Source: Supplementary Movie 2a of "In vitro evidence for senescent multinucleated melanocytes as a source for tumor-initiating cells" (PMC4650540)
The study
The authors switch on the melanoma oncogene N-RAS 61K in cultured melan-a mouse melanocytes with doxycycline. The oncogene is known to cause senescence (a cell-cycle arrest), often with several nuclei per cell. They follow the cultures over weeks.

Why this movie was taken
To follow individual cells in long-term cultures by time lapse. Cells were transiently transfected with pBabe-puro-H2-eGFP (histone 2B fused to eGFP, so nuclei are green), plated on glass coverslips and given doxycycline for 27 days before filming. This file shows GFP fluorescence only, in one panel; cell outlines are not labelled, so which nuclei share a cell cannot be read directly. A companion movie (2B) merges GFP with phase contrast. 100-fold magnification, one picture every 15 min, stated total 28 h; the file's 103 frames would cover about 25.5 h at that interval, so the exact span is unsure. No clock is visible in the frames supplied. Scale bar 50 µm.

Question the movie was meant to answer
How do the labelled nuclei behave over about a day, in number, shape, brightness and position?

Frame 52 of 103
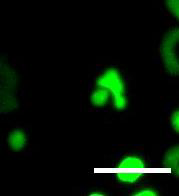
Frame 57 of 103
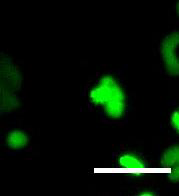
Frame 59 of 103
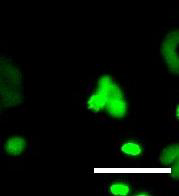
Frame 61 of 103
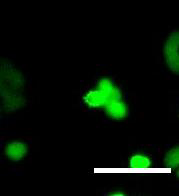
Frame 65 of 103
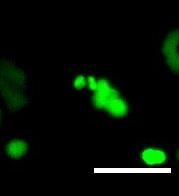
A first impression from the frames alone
A round nucleus emerges from the lobed group and then divides alone while its partners stay in interphase. Seen: a compact mass (frame 50) gives way to a round body beside an arched, necked partner (52-53). The body then becomes mottled and jagged (56-61), forms a speckled ring (62) and appears as two masses (65). The adjacent lobes stay smooth throughout. Established: nuclei sharing one cytoplasm usually enter mitosis together, so this asynchrony favours a separate cell by the time of mitosis. Inference: either a small cell lay over or against the lobed one all along, or a mononuclear cell was recently produced by a multinucleated cell and returned to cycling. The second route would link a multinucleated, supposedly arrested cell to proliferating progeny. The frames do not separate the two, because membranes are unlabelled and the body cannot be followed as a distinct object before frame 52.

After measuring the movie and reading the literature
A cell beside lobed nuclei divides alone
In one filmed case, a nucleus comes clear of a lobed cluster and divides normally while the cluster stays undivided; the authors already show this as a cell budding from a multinucleated cell, but the film does not prove that the cell came from it.

What cannot be settled comes first. Whether the dividing cell was born from the multinucleated cell needs a membrane label, depth, or a lineage mark before frame 51. This film has none of these, so origin is untested. The one indirect test I could extend, projected area, does not discriminate.

The event itself is real, in 1 of 1 case. A compact nuclear cluster at frame 50 resolves at 51 into a round nucleus and an arched, necked partner. The round nucleus becomes mottled and jagged, forms a speckled ring at 62, compacts at 64, shows two masses at 65 and then gives two daughters that move apart. Its fine texture rises from frame 56, while the neighbouring lobes show no rise and become slightly smoother. Some of that contrast may be focus, and clipped pixels limit what can be said of the lobes, but two separating daughters cannot be a focus effect.

The companion phase movie answers one question the reader left open. From frames 55-56 the nucleus sits in its own round, refractile outline, with the lobed group flat outside it. Solitary division is then ordinary, since separate cells need not divide together.

The authors describe and plot this very sequence in Figure 2c,d, with arrows from the start, as a cell that buds and divides. Similar release of small dividing cells is known as neosis. The finding is therefore in the source paper.

Does the film prove budding? I first thought that the cluster's failure to shrink argued for an overlapping separate cell. The check weakened this: the cluster's area ranged from 613 to 790 pixels before anything left, and with a relative threshold its early area equalled its later one. In Movie 1 a parent nucleus did shrink on releasing a body, but that is one case. What remains is a bright phase edge crossing the cluster in frames 43-50, which may be a border or a ruffle, the lack of a visible strand at release, and two other labelled small cells dividing in the same field. Against these, a connected lower lobe is visible early, and Movie 1 shows a body parting on a strand, though without later division. I rate prior separation 0.5 and release during the film 0.43, which is close to undecided.

The sorting experiment supports origin from senescent cells for the population, not for this cell. Interest is low: this is the authors' headline event, with a caveat.

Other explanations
A. Budding during the film, then division (authors' reading), 0.43. For: arrows follow a lower lobe from 0 min and 4h45; distinct lower lobe in frames 12-40; Movie 1 shows a membrane-labelled cell shedding a nucleus. Against: no furrow or cytoplasmic neck seen at release in 2B, though phase in a dense layer could miss one; lobe identity is lost in clipped frames 44-50.
B. Mitosis of one nucleus inside a shared cytoplasm, 0.04. For: bodies touch in projection until 63. Against: the rounded outline encloses the body alone from 55-56; the group shows no texture rise.
C. Death or fragmentation, 0.02. For: speckled ring and clumps. Against: ordered sequence, two equal daughters that remain smooth and motile to frame 103.
D. Focus, clipping or compression artefact for the division, 0.01. For: sharpening on rounding. Against: two separating daughters. Clipping does block any DNA balance between group and body.
B, C and D make up the 'other' 0.07.

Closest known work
Nearest: PMC4650540, the source (opened): same event, same cell, same figure. Left as new: nothing but a caution that this film leaves origin unproven.
PMC1664585 (opened in passages): neosis review; senescent polyploid or multinucleate cells release small mononuclear cells by nuclear budding and asymmetric cytokinesis in time lapse, and these divide by mitosis. Same idea; other cells and triggers, and the mother cell dies, whereas here it persists.
PMC4562906 (opened in passages): RAS-driven multinucleate senescent fibroblasts arise mostly from failed mitosis; cites this study for proliferative progeny.
PMC3349023 (opened in passages): osteoclasts split by thinning strands, like Movie 1; no later mitosis in the passages read.
PMC5177773, PMC9368617, PMC4089188, PMC3858113 (listing only): polyploid cancer cells giving progeny by budding or atypical division.

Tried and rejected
Conserved area as proof of overlap: demoted after a check, because area varies about as much without any loss and depends on threshold. H2B balance between group and body: rejected, clipped pixels and upward signal drift. Backtracking the body to one lobe: lower lobe visible in 12-40, identity lost in 44-50. Frame 65 as two overlapping interphase nuclei: rejected by 62-70. Single channels of 2B as clean phase: only partial, the green overlay leaves an outline, so the band at 43-50 is suggestive. A search on asynchronous mitosis found no direct mammalian live comparator; that nuclei in one cytoplasm usually enter mitosis together is general knowledge here.

